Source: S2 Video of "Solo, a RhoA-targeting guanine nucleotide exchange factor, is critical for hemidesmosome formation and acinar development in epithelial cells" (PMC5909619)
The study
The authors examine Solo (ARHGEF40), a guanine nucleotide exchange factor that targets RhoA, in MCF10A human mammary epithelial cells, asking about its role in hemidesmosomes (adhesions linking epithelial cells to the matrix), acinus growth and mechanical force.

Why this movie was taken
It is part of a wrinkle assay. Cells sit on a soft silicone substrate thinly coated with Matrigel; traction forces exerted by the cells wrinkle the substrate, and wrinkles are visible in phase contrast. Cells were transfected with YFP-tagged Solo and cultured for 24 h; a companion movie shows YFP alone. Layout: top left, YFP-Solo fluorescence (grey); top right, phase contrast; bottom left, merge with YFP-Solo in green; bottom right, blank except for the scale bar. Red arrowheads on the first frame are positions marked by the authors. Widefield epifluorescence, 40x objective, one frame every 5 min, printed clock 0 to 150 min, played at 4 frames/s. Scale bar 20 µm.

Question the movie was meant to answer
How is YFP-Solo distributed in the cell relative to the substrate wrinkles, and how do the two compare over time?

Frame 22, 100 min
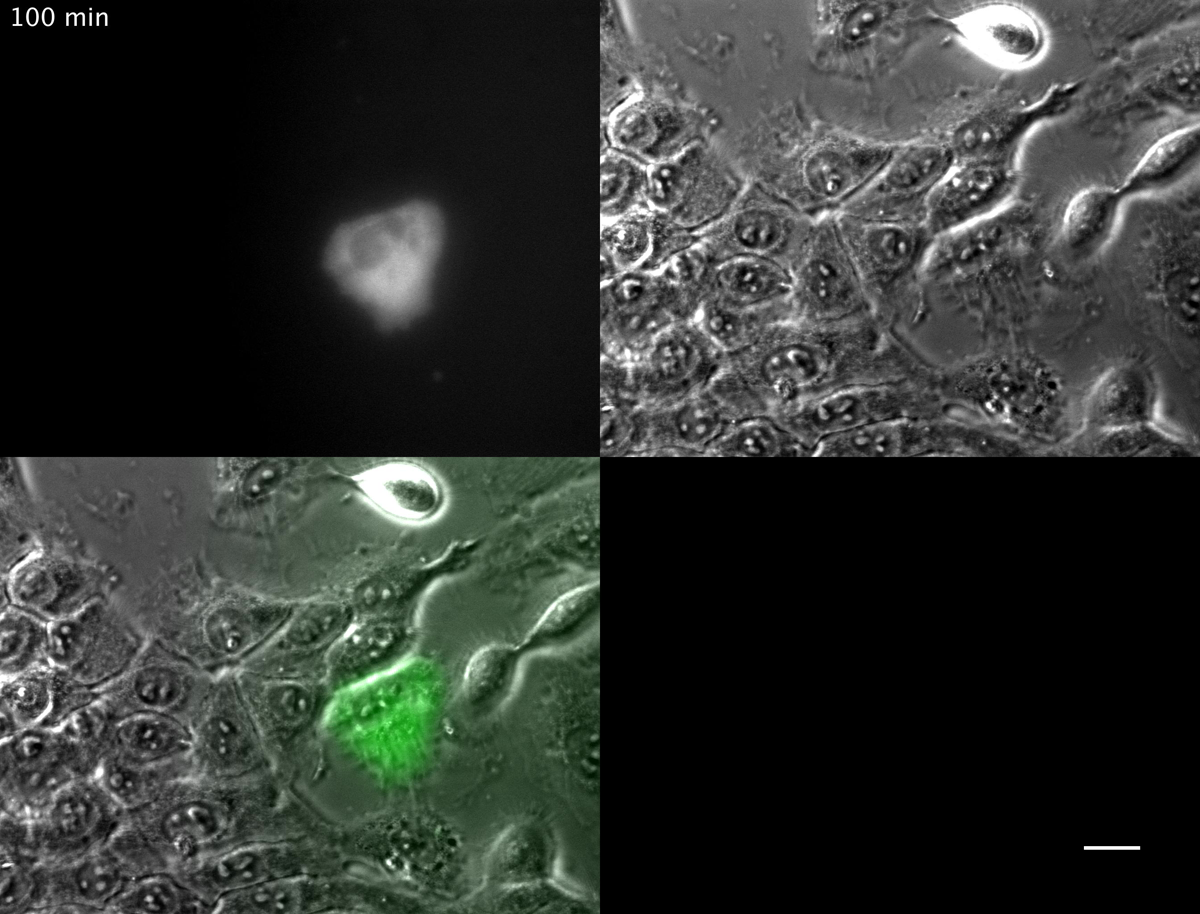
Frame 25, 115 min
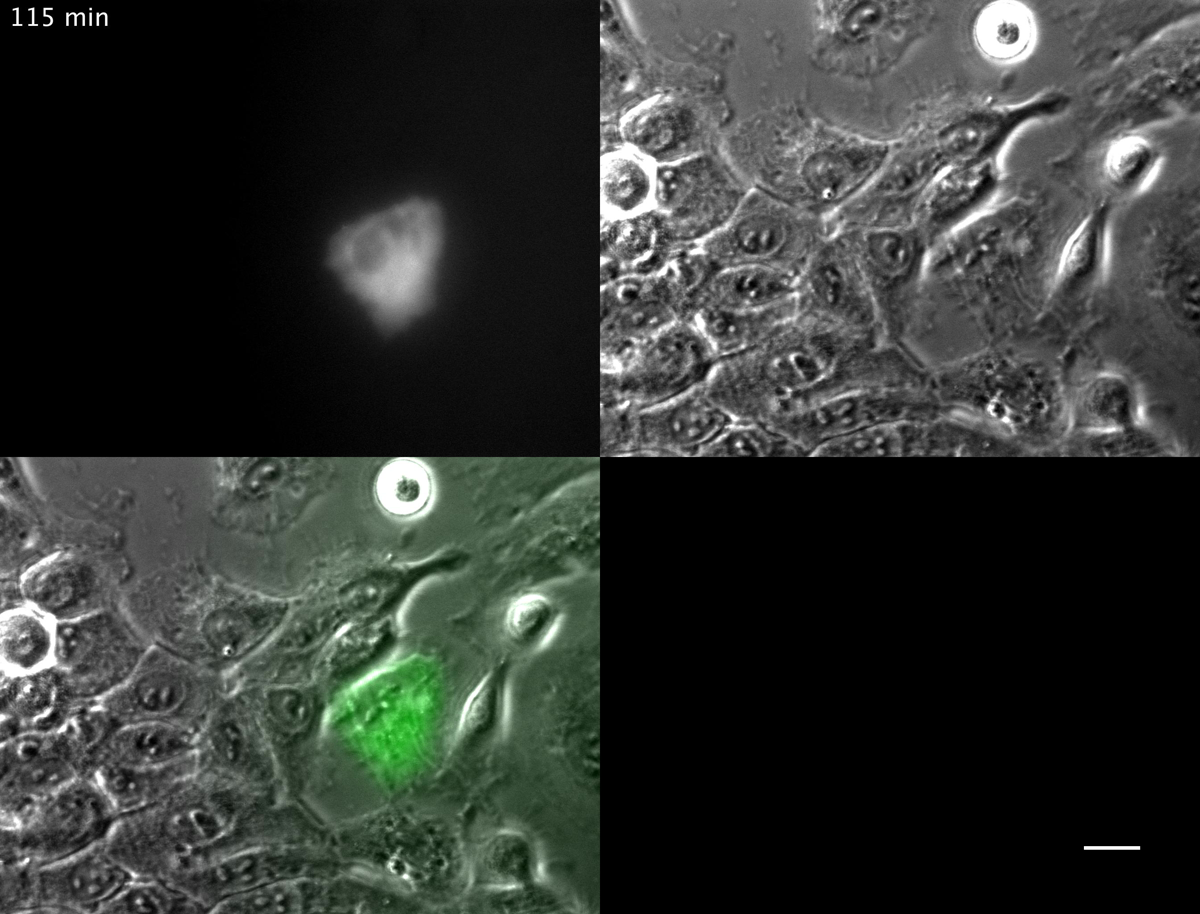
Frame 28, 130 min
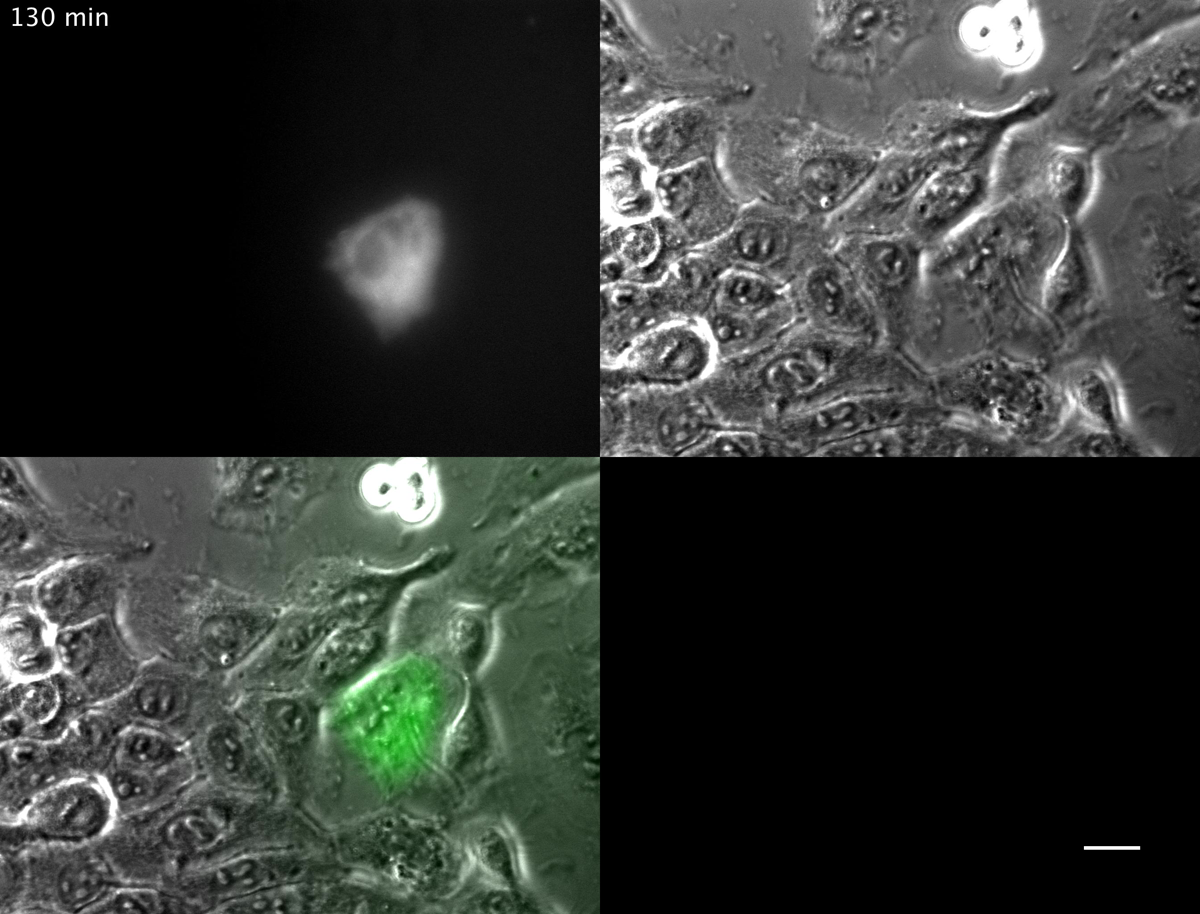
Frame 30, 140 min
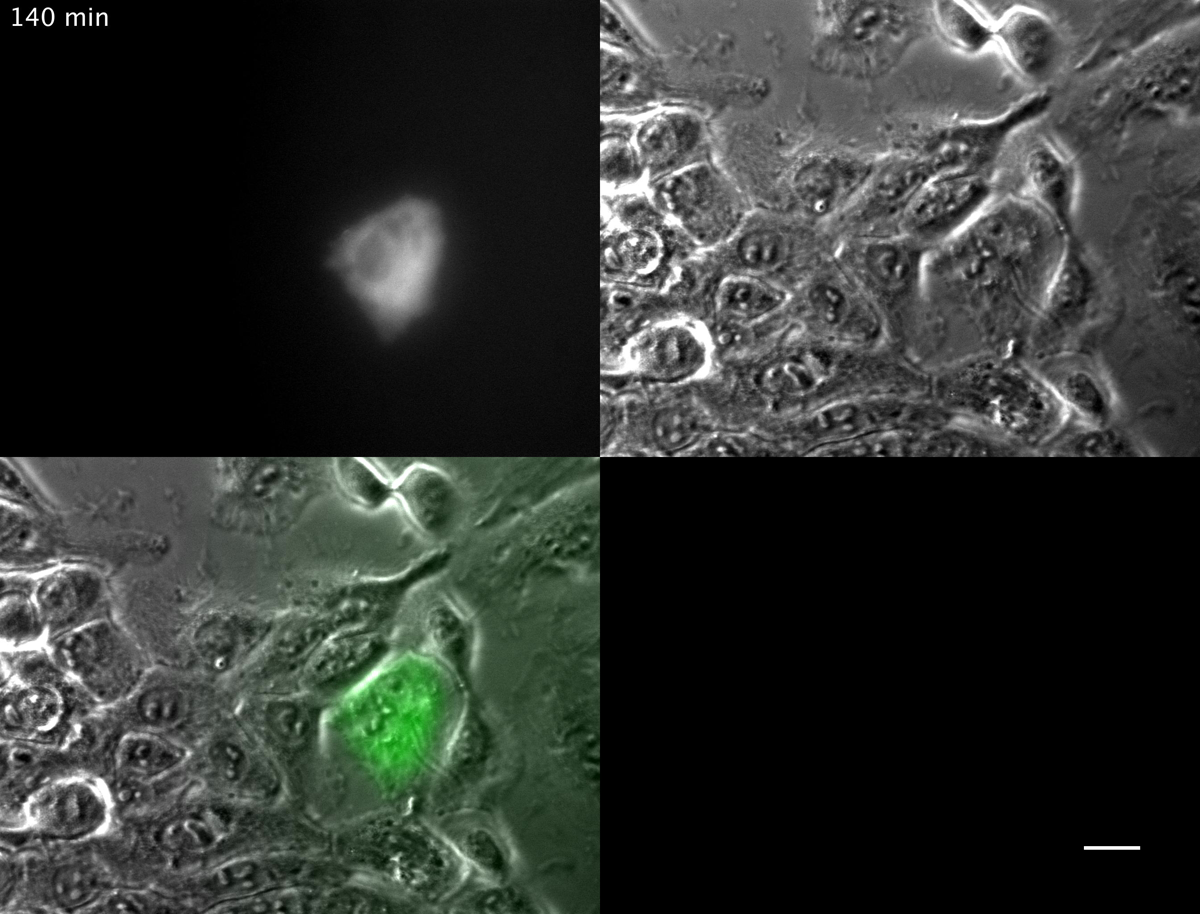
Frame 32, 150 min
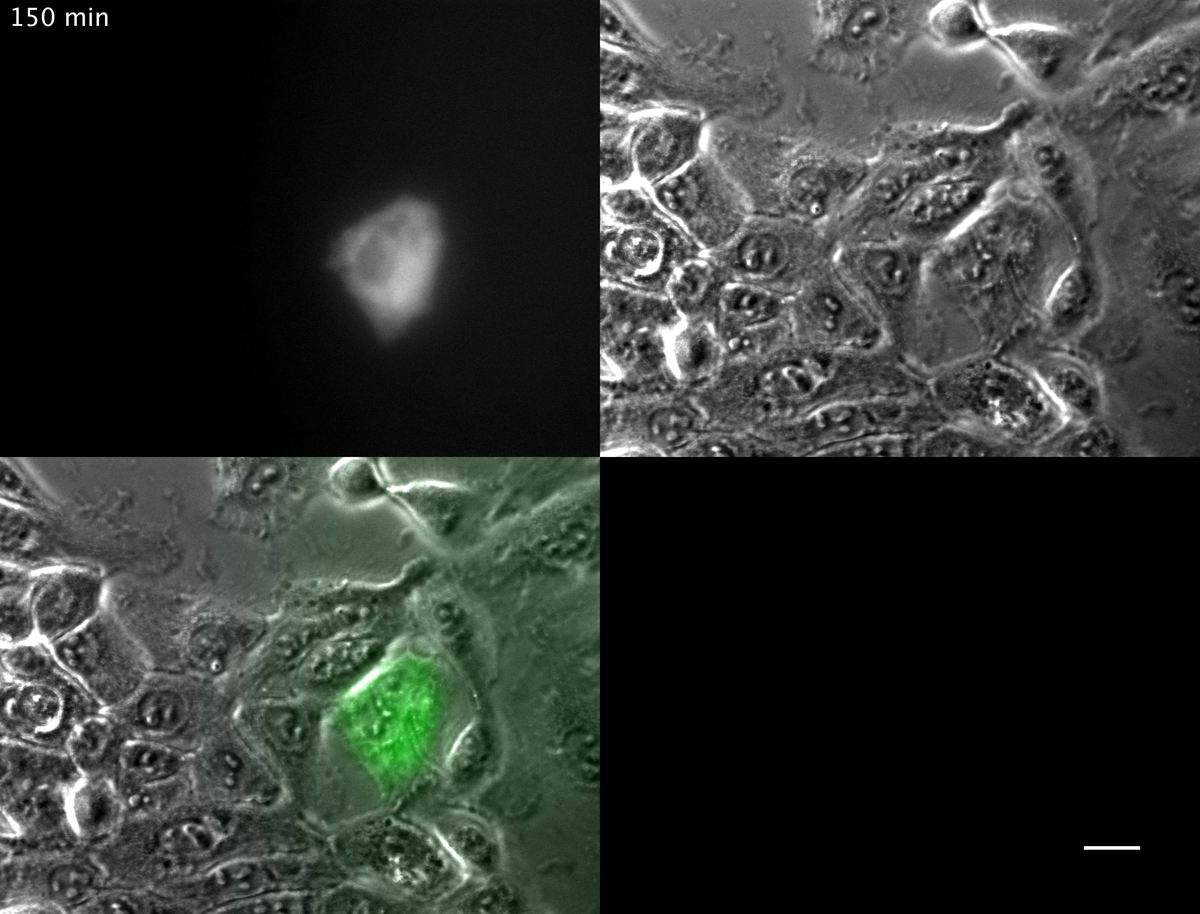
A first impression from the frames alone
Long folds switch from the cell below to the newborn daughter as its tail arrives. Frames: folds toward the cell below become hard to follow by 110 min. At 115 min a long curved pair runs to the daughter's tail, deepens at 125-135 min, and softens at 140 min as that daughter flattens. Inference: the substrate may couple the two cells mechanically, and an unlabelled cell fresh from mitosis may set the direction of folds that the assay would assign to the Solo cell. This matters for scoring wrinkles per transfected cell. Loss of sharpness at 105 min explains some fading but not the new course.

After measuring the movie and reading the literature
Old substrate fold bends toward arriving daughter cell
In the one event available, the outer end of an existing wrinkle pair in the soft rubber under a labelled cell turned about 25-30 degrees to meet the tail of a newly divided neighbour, but the movie cannot show whose force turned it.

The deciding test, separating the two cells' forces by beads or by cutting the daughter's tail, cannot be run on this file. The cause is therefore untested, and everything below concerns one fold pair, one daughter and one movie.

Cells on this thin silicone wrinkle the rubber they pull on. At the start, folds run from under the YFP-Solo cell across a bare strip to an unlabelled cell below. The first reader proposed that they switch to a newborn daughter as its tail arrives.

The late arrangement is real. From 115 min a curved pair meets the daughter's tail at the Solo cell's edge. An angular sweep puts the outer segment's bright line at 5-10 degrees from straight down in 8 of 8 frames at 0-35 min, 20-30 degrees in 11 of 11 frames at 40-90 min, and 45-55 degrees in 8 of 8 frames at 115-150 min. In that last period it beats every comparison position in 7 of 8 frames (dark line, 6 of 8). Its strength rises from 0.80 at 110 min to 3.37 at 130 min, starting while focus is still poor.

"Switch" is too strong. The inner part lies on a fold followed from about 5 min. Part of the turn, from about 10 to 20 degrees, came by 40 min, when no neighbour was there. The right-hand folds to the cell below faded from 2.35 at 35 min to 0.67 at 100 min, before contact and before the focus change. Meanwhile the Solo cell's lower tip advanced into the strip they had spanned. Least-cost tracing showed no step at arrival.

The movie has one internal comparison. At 15-20 min the mother's tail lay near the same place, yet the outer end stayed within 10 degrees of vertical. Contact with a neighbour is not sufficient. Nor does a fold pointing at a cell identify the puller, since wrinkles are mostly perpendicular to principal traction. The late fold also runs past the tail toward other spreading cells.

The best account is an old fold redirected by the Solo cell's own spreading and a re-adhering daughter together; that their strains add in the rubber is inferred. The YFP-only movie offers no equivalent geometry.

The paper's wrinkle results, Discussion, Fig 6 and S3 Fig do not mention this event. Elastic coupling of cells through a substrate is known. What remains new is one ambiguous example, useful as a caution that wrinkles under a transfected cell in a crowded field may not be its work alone.

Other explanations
(a) Daughter's pull alone. For: strengthening and +50 degree course start at contact. Against: at 15-20 min the mother's tail lay near the same spot, about (440,310), yet the outer end stayed at +5 to +10 in 2 of 2 frames; turning and fading began before arrival; wrinkles are mostly perpendicular to principal traction, so a fold pointing at a cell does not show that cell pulling along it. Likelihood 0.15.
(b) Solo cell's own reshaping, with the tail settling on the fold. For: early turn with no neighbour there, slow fading, advancing tip. Against: abrupt gain at 115 min while the tip moved little (y 337 to 342). Likelihood 0.15.
(c) Membrane edge, retraction fibre or cell border, not a substrate fold. For: retraction fibres around the rounding mother; outer end close to the daughter's bright edge. Against: parallel bright/dark pair continuous with the long-lived inner fold. Likelihood 0.08.
(d) Focus artefact. Against: gain at 115-120 min during poor focus, with a new course. Likelihood 0.02.

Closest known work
Nearest: PMC6396918 (opened in excerpts): keratocyte pairs interact elastically through a compliant substrate and turn before contact. Same: cells coupled by substrate strain. Differs: bead displacements and migration; no wrinkles or post-mitotic cell in the passages read.
PMC9010416 (opened in excerpts): wrinkle force microscopy; wrinkle direction mostly perpendicular to traction. Differs: calibration against traction, no neighbour arrival in the passages read.
PMC7614879 (opened in excerpts): MCF10A re-spreading after division; daughters return along retraction fibres to the mother's footprint. Differs: no wrinkles under a neighbour in the passages read.
Left as new: only the single sight of a neighbour's existing wrinkle bending at its outer end when a daughter arrives. Searches (titles and abstracts only) found no such report.

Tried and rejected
Structure-tensor angles in fixed windows: mixed with organelles and edges, no clear turn. Least-cost tracing: cost ratio 0.86-1.37 with no step at arrival, path often stopping at x=430; it counts against a wholesale switch and supports only the inner fold's long life. Fixed gap-side segment: reads 1.1-2.1 before 105 min because older structures cross it; superseded by the angular sweep. The sweep's dark line was less consistent than the bright one: single frames at -15 to -30 degrees at 55, 60 and 70 min, and +75 at 110. High-pass YFP on the path rose from about -1 at 70 min to about +6 at 100 min, before arrival; widefield blur, not read as Solo recruitment. Whole-panel drift (-31, +20 px) reflects mostly moving cells, since debris in the gap stays put; not applied.

